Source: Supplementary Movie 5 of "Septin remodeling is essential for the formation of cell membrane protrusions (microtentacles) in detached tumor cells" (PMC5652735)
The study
The authors use cultured human tumor cell lines, mainly breast cancer lines, to ask whether septins (GTP-binding cytoskeletal proteins) play a part in microtentacles, the long, mostly microtubule-based protrusions of detached tumor cells, and in how detached cells attach and interact.

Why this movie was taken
It is part of the hanging drop aggregation assay. MDA-MB-436 breast cancer cells were treated with DMSO (solvent control, left panel) or 50 µM forchlorfenuron (FCF, a compound that inhibits septin dynamics, right panel) for 3 h before detachment and during the experiment. Detached cells were placed in 50 µL hanging drops in a 96-well hanging drop plate and imaged on an automated light microscope. There is no fluorescent marker; the images are greyscale transmitted light. The methods give one image every 3 min for 2 h; the printed clock runs from 00:00 to 02:12, apparently h:min. No scale bar is shown, and it is not stated whether both panels have the same magnification.

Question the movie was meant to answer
How does the arrangement of detached cells in a hanging drop change over about two hours, and does it differ between DMSO and FCF?

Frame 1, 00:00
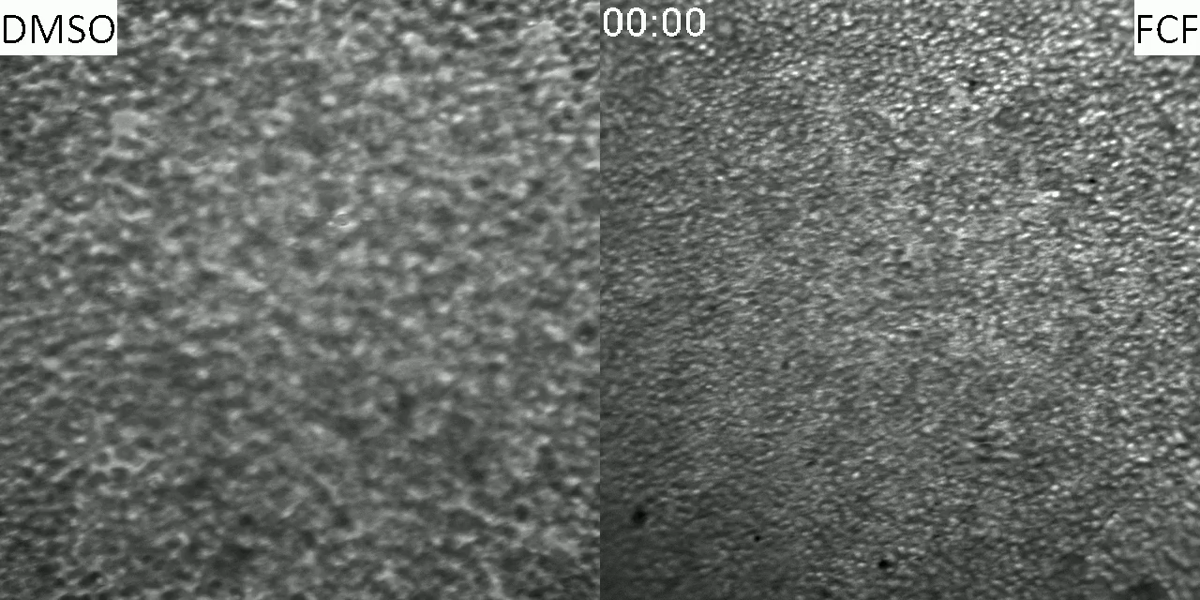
Detached MDA-MB-436 cells hang in a drop with no solid surface to grip, so they can hold only one another. Gravity should carry them down to the curved air-liquid interface, where crowding brings them into contact. In detached tumor cells generally, microtubules push microtentacles outward against the contractile actin cortex (PMC4467435), and these protrusions can bridge neighbours before adhesion proteins secure the contact and actomyosin pulls clusters tighter. Septins assemble into filaments that associate with actin, microtubules and membrane, so they could tune both protrusion and cortical tension. FCF is thought to stabilise septin filaments, but it also slows migration in epithelial cells depleted of SEPT7, so it has other targets (PMC7016606). The experiment asks whether cells with restrained septin turnover gather differently.

At time zero both populations are still spread as a dense, nearly continuous layer across the field, with no compact aggregate and no large cleared space. The DMSO layer has a coarser, patchy texture with a few short pale lines, while the FCF cells make a finer, more even grain. The DMSO layer is also in softer focus, which by itself coarsens the grain, so the texture is weak evidence for early clumping even though drug exposure began 3 h earlier. Individual cell borders and microtentacles are not resolved, so the evidence here will be collective arrangement.

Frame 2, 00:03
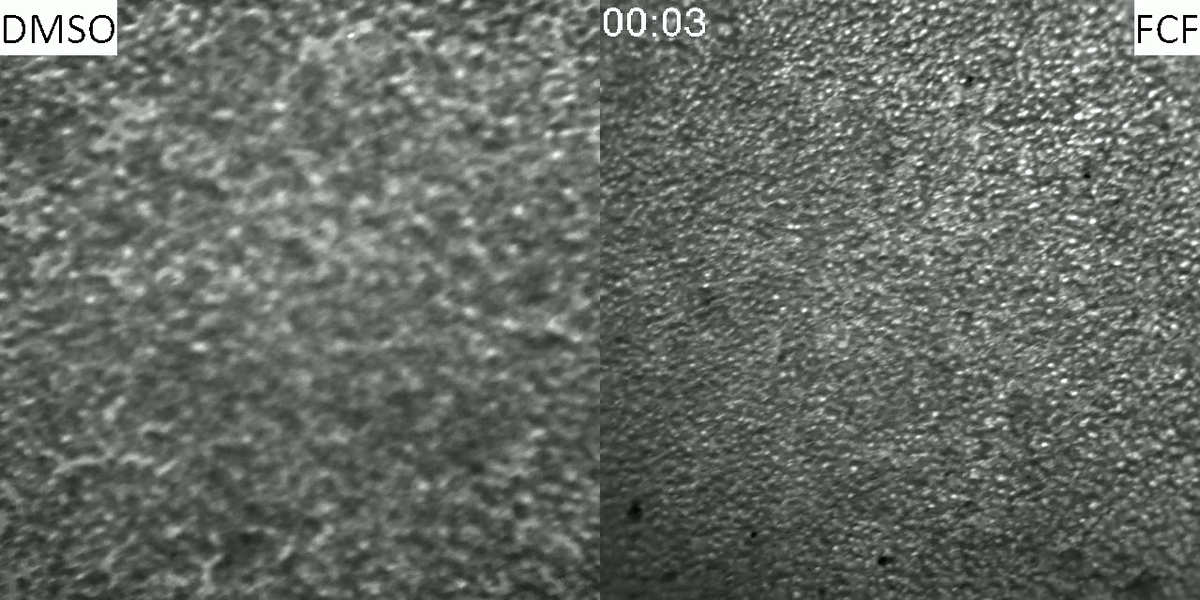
Both populations are still settling as continuous layers, and much of what moves is whole groups of cells, not individuals trading places. In FCF the grain and the dark specks shift together by about half a cell diameter, so the drop or the stage is carrying the whole field. Part of the fine pattern changes as well, which leaves room for cells still sinking into the layer. In DMSO the pattern can be followed only in part, and neighbouring regions move by different amounts, up to about one and a half cell diameters, so this layer is being sheared or redistributed.

Passive transport is the likeliest cause: cells of this size typically sink several micrometres per second, far enough in three minutes to cross much of a small drop, and drop currents can add to this. Crawling is unlikely without a substrate.

The DMSO layer shows a few short, pale, curved lines, clearest toward the lower edge, which could be narrow clearings between cells or cells joined in chains. Neither population has compacted or opened a broad gap, so this interval shows no clear FCF effect on aggregation.

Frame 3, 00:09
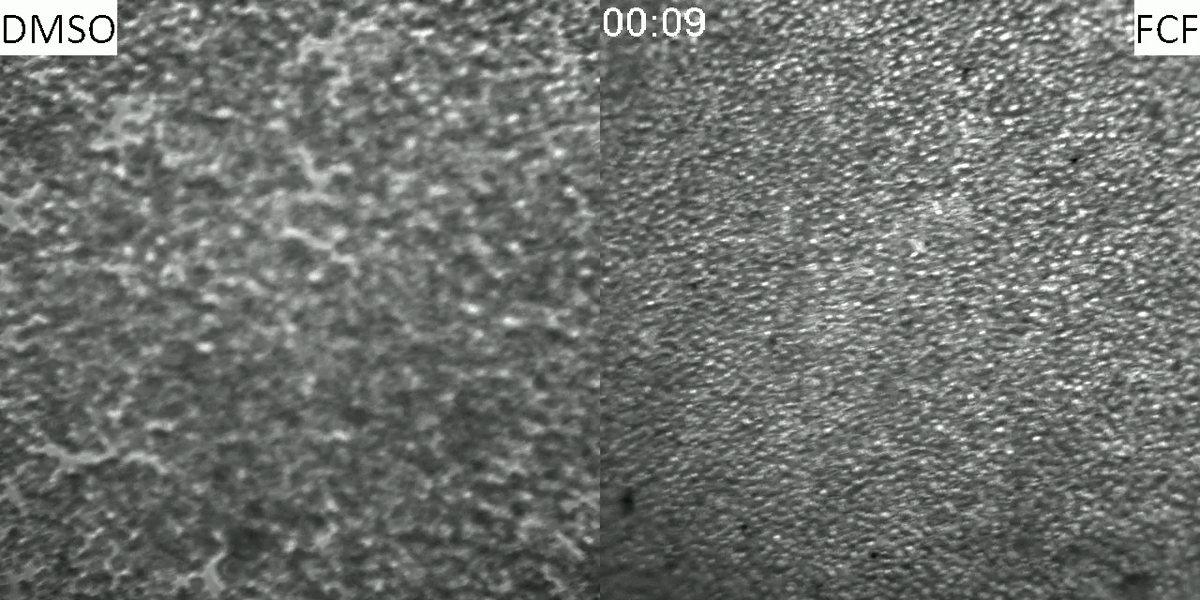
The DMSO layer is beginning to crack open while its cells start to keep their neighbours. The pale line near the lower edge persists from six minutes earlier and has lengthened and branched, and similar lines have appeared near the centre and toward the upper side. Their smooth interiors and the darker, granular cells along them suggest narrow cell-free clefts, not chains of cells. The surrounding pattern can now be followed from image to image far better than in the first three minutes, as expected if contacts are beginning to hold.

Branched clefts are what a weakly joined layer should form when local groups gather and the looser contacts between them part. Microtentacles may make the first bridges, with adhesion proteins then securing them, but neither is resolved here. Layer shearing or sliding on the curved interface could also open them.

The FCF cells remain an even, granular layer, apart from one small pale spot. The layer and its dark specks drift together by about one cell diameter, and the grain looks more aligned, probably from drop movement or blur. No clefts are visible there, which could mean weaker or slower gathering, but this layer may simply not have settled yet.

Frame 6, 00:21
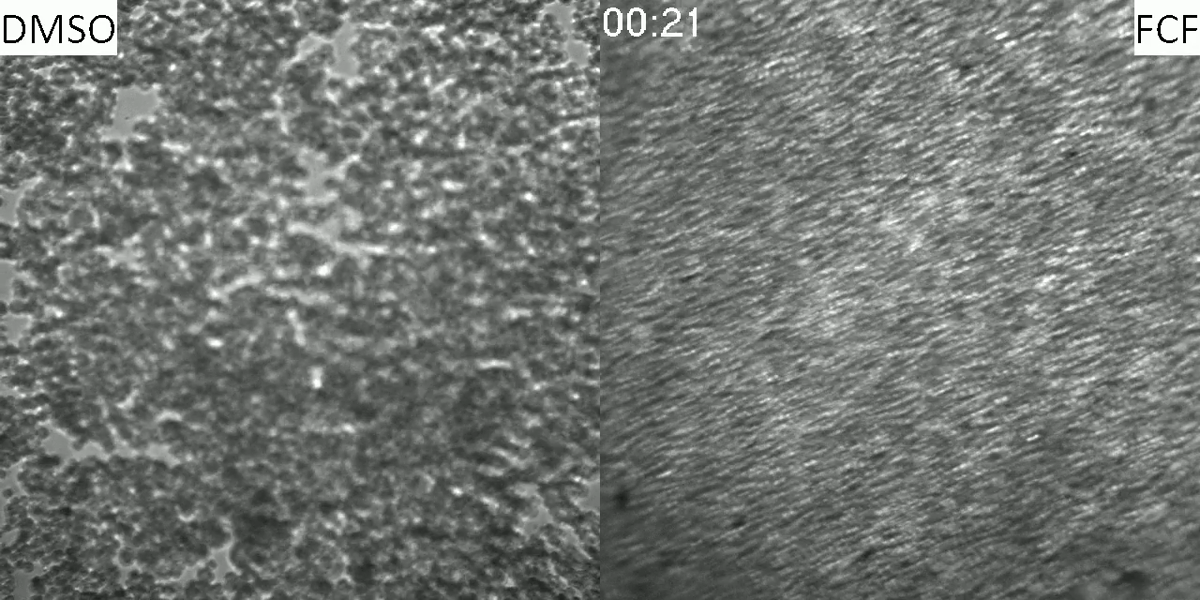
The DMSO cells are now drawing together into a cohesive network, and the layer is tearing open between them. Clefts have widened into smooth, featureless, sharp-edged patches, with darker, granular cells around them. The upper gap was already clearing by 00:12, and by 00:18 others had opened along one side and near the centre. They keep their places in the layer and grow, as expected if neighbouring cells adhere and the layer shrinks laterally. Actomyosin contraction after microtentacle and adhesion contacts could supply the pull, but cells sliding down the curved interface could also thin the layer.

The FCF cells remain a continuous layer without such gaps. From 00:09 to 00:18 their pattern also travels with little change, so they now keep their neighbours too. The difference is therefore less a matter of loose against attached cells than of whether neighbours pull apart to leave gaps, though dense packing could also hold FCF cells in place. Their sudden streaked look at 00:21 follows a rounded grain at 00:18 and smears a dark speck as well, so it is probably drop movement or motion blur rather than cell elongation.

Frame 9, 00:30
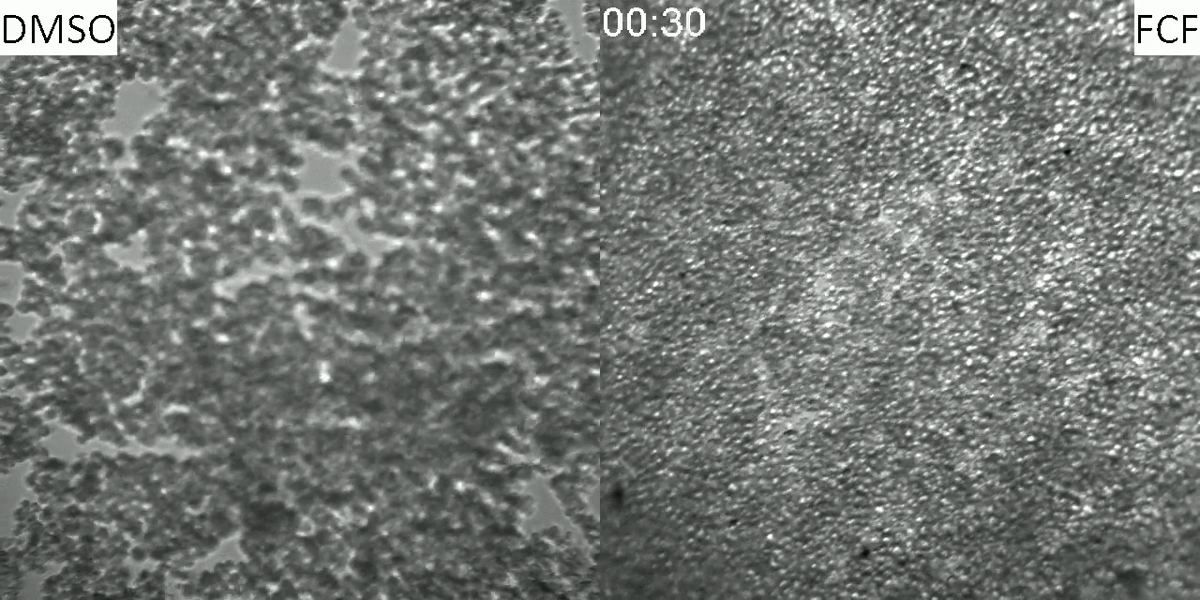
The DMSO cells keep pulling into a cohesive sheet, and existing tears widen as the cells around them draw back. The two sides of the central gap part steadily, by about one cell diameter since 00:21, and the slit just below it and the gap near the lower right broaden too. Rounded cells bulge from the gap rims. A narrow strip of cells still lies between the central gap and the slit, although a pale, soft-focus band at one end suggests that its hold there is already slight. Almost all the surrounding pattern can now be followed from image to image, which fits stable contacts. Actomyosin contraction through those contacts could drive the retraction. However, the lower middle stays closed while gaps widen around it, so sliding toward the drop's lowest point could also contribute.

The FCF cells return to a rounded grain by 00:27, supporting drop movement or blur as the cause of the streaks. Their pattern is followed just as well, yet they show only faint persistent pale patches, perhaps early thinning, and no clear gaps. That fits neighbours that stay together but generate little net pull.

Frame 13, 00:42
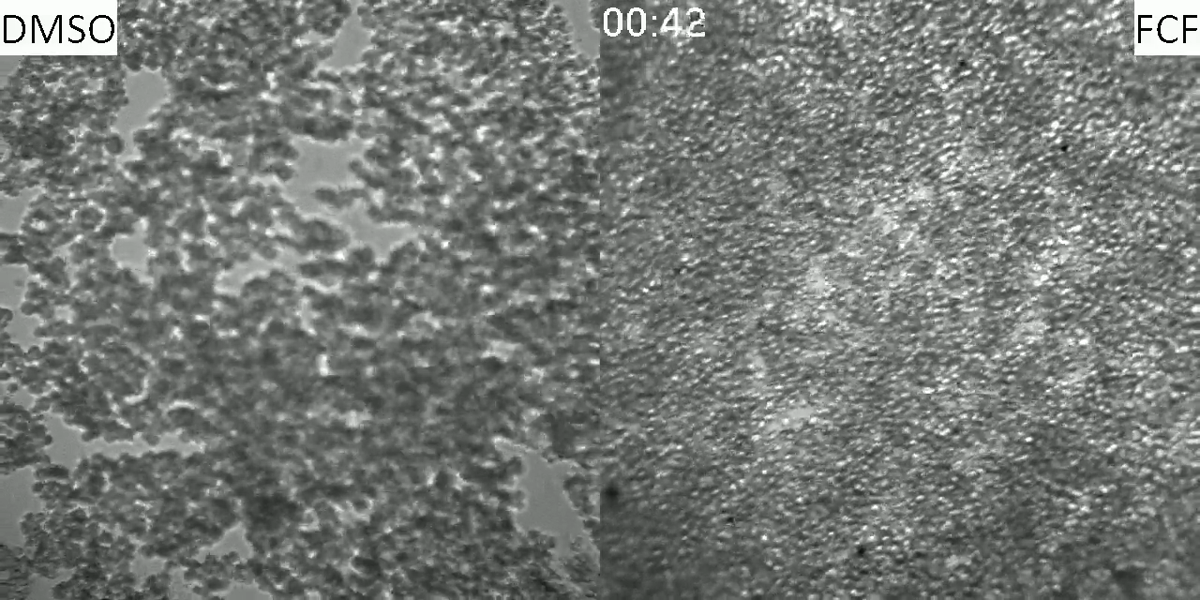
The DMSO cells keep drawing apart around the central gap at nearly the earlier pace, and one of their weaker links has now given way. The strip of cells between the central gap and the slit comes free at one end by about 00:36. By 00:42 a broad channel joins the two openings, leaving a short finger of cells anchored on the other side. The finger travels with the rim that anchors it and hardly changes length through the parting, shortening by less than a tenth by 00:42. A strip stretched like elastic would have recoiled, so it probably held little stored tension when it came free: contacts there may have slipped, or stress had already relaxed as in a viscous tissue. The separating rims, more than contraction of the strip itself, seem to have opened this link. The gap near the lower right also widens, but the upper one mainly changes shape, so cells are being pulled together locally rather than shrinking evenly.

The FCF cells stay in a continuous layer, but their pale patches sharpen gradually in the same places. This strengthens the earlier suggestion of thinning: FCF may delay or weaken gathering rather than abolish it, though differences in density remain possible.

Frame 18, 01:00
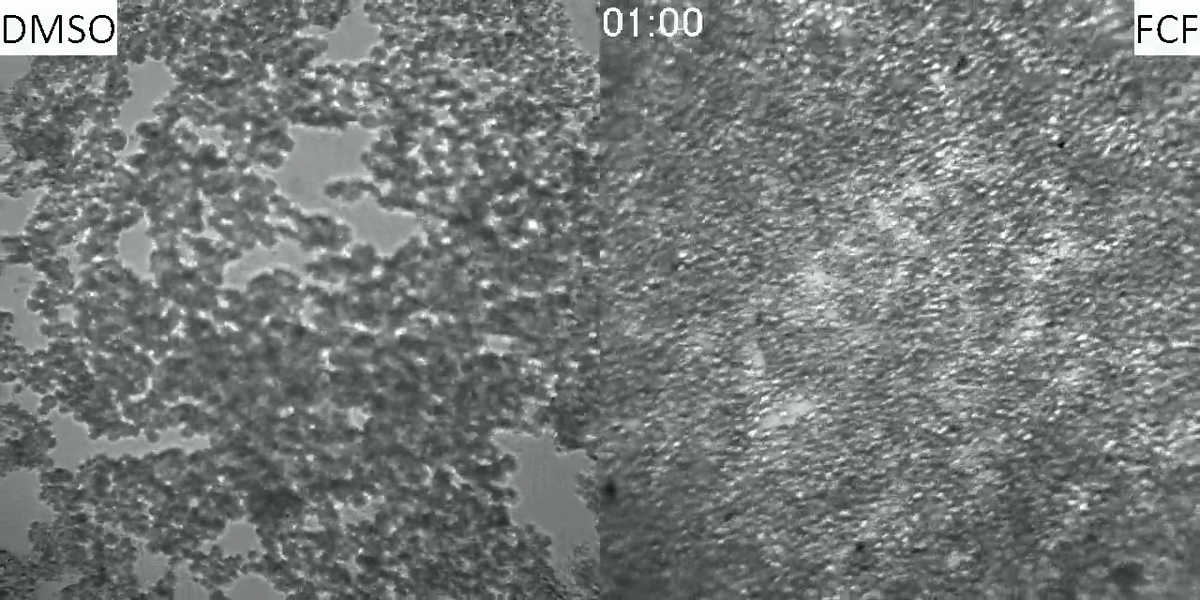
The DMSO cells have moved from tearing to slow consolidation: no new large gap opens, but existing ones keep widening as the cells around them draw back. The merged central gap and its neighbour below broaden gradually, and the lower-right gap spreads sideways. The broken finger stays attached at its base, shortens slightly and ends in a blunter, rounded tip. This supports the earlier idea of viscous relaxation, with adhesive cells minimising exposed edge while cortical actomyosin probably supplies tension. Rims retreating around separate gaps favour local pulling over sliding toward one low point, though gravity may still help. The loss of speed suggests that most cells now have stable neighbours and must rearrange past one another to compact further.

The FCF cells still form a continuous layer. Their pale patches persist in place and a few lower ones become slightly clearer, suggesting slow thinning without clear tearing. Streaking returns abruptly at 00:51 and partly fades while the patches and dark specks hold position, so it is not evidence of cell elongation.

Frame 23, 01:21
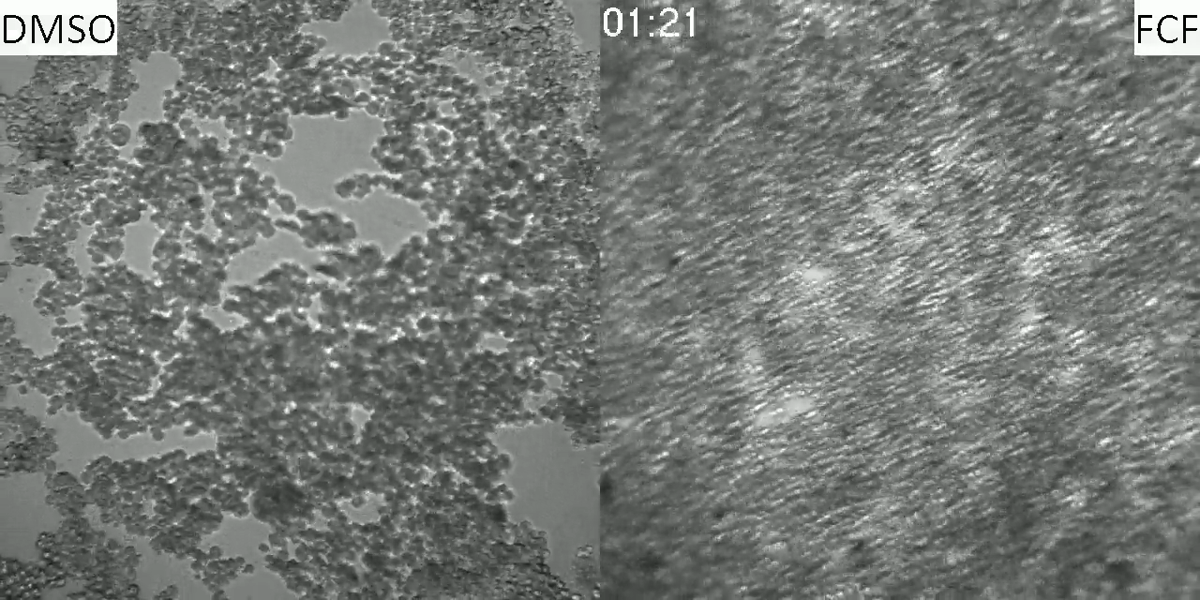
The DMSO cells now hold a stable but loosely packed network, and the rims of the central and lower-right gaps draw back only a little further. From 01:09 sharper focus resolves individual rounded cells that bulge separately from the gap edges and touch without flattening into a smooth surface. Some small openings between clumps therefore probably became visible rather than newly torn. The broken finger persists as a beaded chain one or two cells wide, so its blunt tip at 01:00 was partly soft focus, and the case for viscous relaxation is weaker. A freely flowing tissue would round such a finger up. Contacts here seem strong enough to hold chains but not to compact them quickly, which would fit a line reported to lack E-cadherin.

The FCF cells remain a continuous layer. Their pale patches stay in place without clearly enlarging, so thinning has nearly stalled. The streaking at 01:21 follows rounded grain at 01:18, again pointing to blur or drop movement.

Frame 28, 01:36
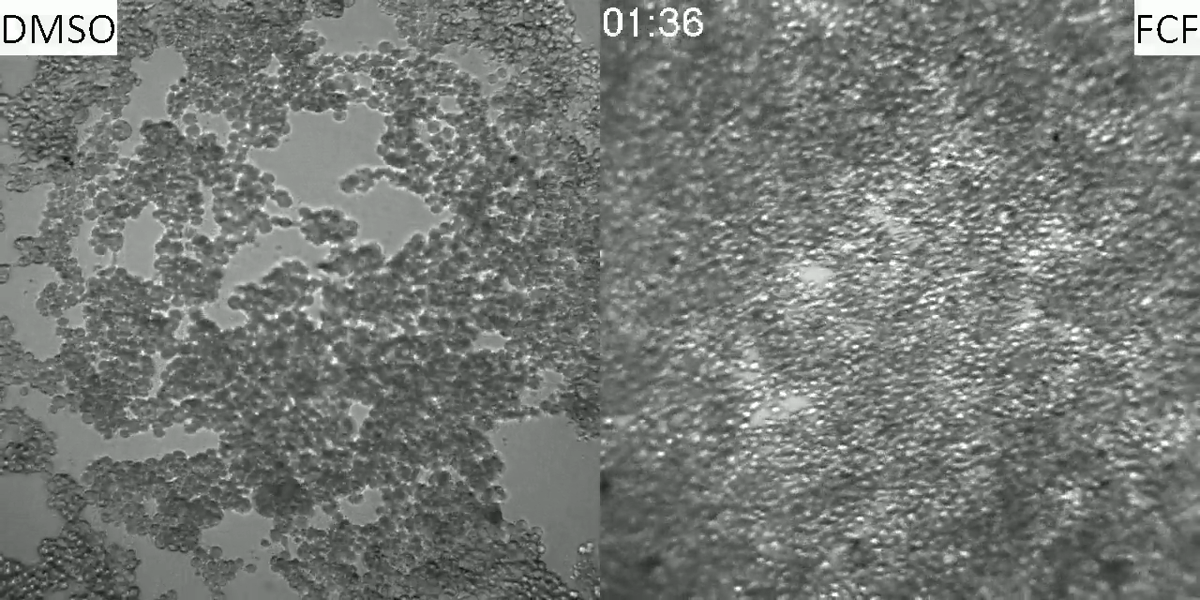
The DMSO network is now nearly settled, with slow remodelling left mainly at its thinnest links. The small clump between the two central openings loses one near-contact as a neighbouring pair of cells separates from it. Its other link, a chain about one cell wide, thins where it meets the clump until only a faint thread narrower than a cell spans the space. That thread could be a stretched membrane tether or a protrusion, which this image cannot tell apart. Thin links have few contacts to share load, so residual cortical tension or local rearrangement could draw cells out of them. The beaded finger above barely changes. Rims of the central gap part by less than half a cell diameter and the lower-right gap widens slightly, but the rounded clumps do not visibly compact, again suggesting that contacts hold cells better than they reshape the aggregate.

The FCF cells return to rounded grain at 01:24, and their fine pattern is followed closely through 01:36, as it has been between streaked images since early in the movie, with pale patches fixed in the layer. Continued stirring is therefore unlikely to be what prevents gaps. The cells have neighbours but generate little net inward pull, through weak adhesion, altered cortical tension or both. Stillness alone does not prove adhesion, and dense packing could also hold them in place.

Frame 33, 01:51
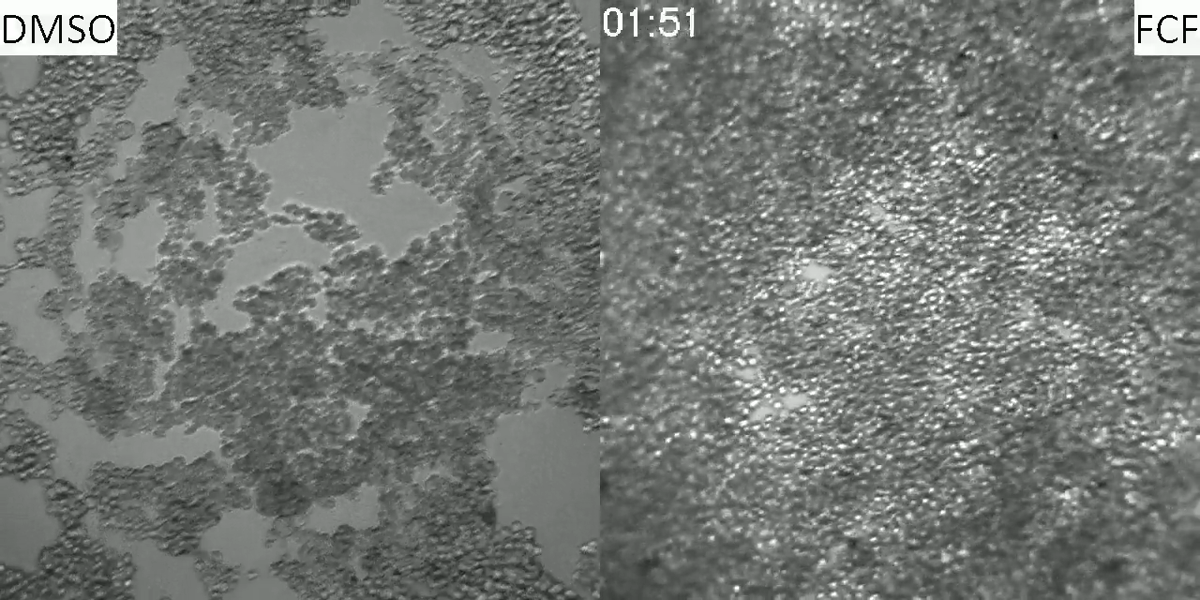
The DMSO network creeps and then shifts abruptly. The free finger starts to curl by 01:39, bends further at its tip by 01:42 and is a short clump close to its base by 01:48. A chain with no neighbour at its far end can gain contacts by curling onto itself, so adhesion plus cortical tension is a likely driver of the early curling. Between 01:45 and 01:48, however, many things move at once: the sides of the central gap jump apart by several times their usual step, the finger finishes folding, and a pair of cells leaves the gap rim and lodges against the small clump. Such synchrony across the field is more easily explained by a disturbance of the drop than by slow cell tension, although the image also refocuses. The folding is thus weak evidence for viscous relaxation. The small clump stays tethered by its thin chain through this shift, so that contact withstands some mechanical load.

The FCF cells, in their separate drop, remain a continuous layer with fixed pale patches and show no such jump. At 01:51 streaks appear across the DMSO cells too, strengthening the case that streaking is blur or drop movement, not an FCF effect.

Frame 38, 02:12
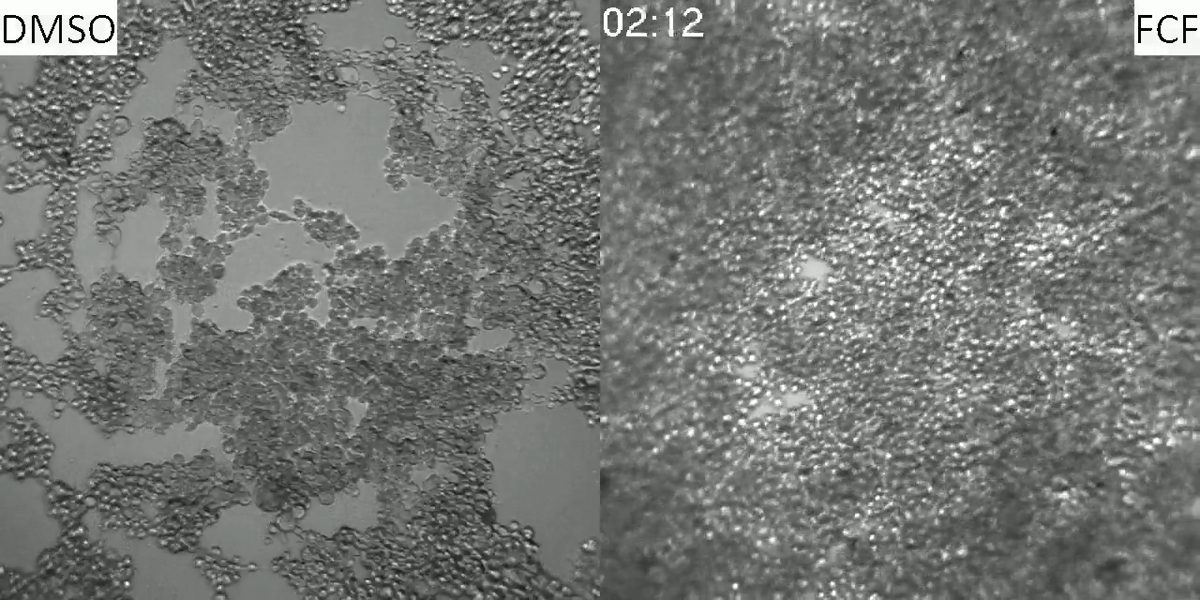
The DMSO network has nearly stopped remodelling, so its contacts now hold an open, branched arrangement instead of driving it into a compact clump. The folded finger stays beside its base without springing back, as expected if its cells gained contacts by curling, and the small clump remains tethered by a thin chain. Cells along the rims still look rounded, so adhesion and cortical tension are probably near balance, with little drive left to flatten or reorder contacts.

The FCF cells remain a continuous layer. Their main pale patches are edged by individual cells, so I would now call these small, stalled openings, not just thinning. Streaks peak at 02:06 and give way to rounded grain by 02:09 while the patches stay fixed, again against cell elongation.

Over two hours, DMSO cells tore into a cohesive network and FCF cells did not. With both layers now sharp, their cell grain is similarly spaced, so a large difference in magnification is unlikely. Restrained septin turnover could weaken contacts or cortical pull, but one drop per condition cannot exclude differences in cell number or layer thickness, or off-target effects.

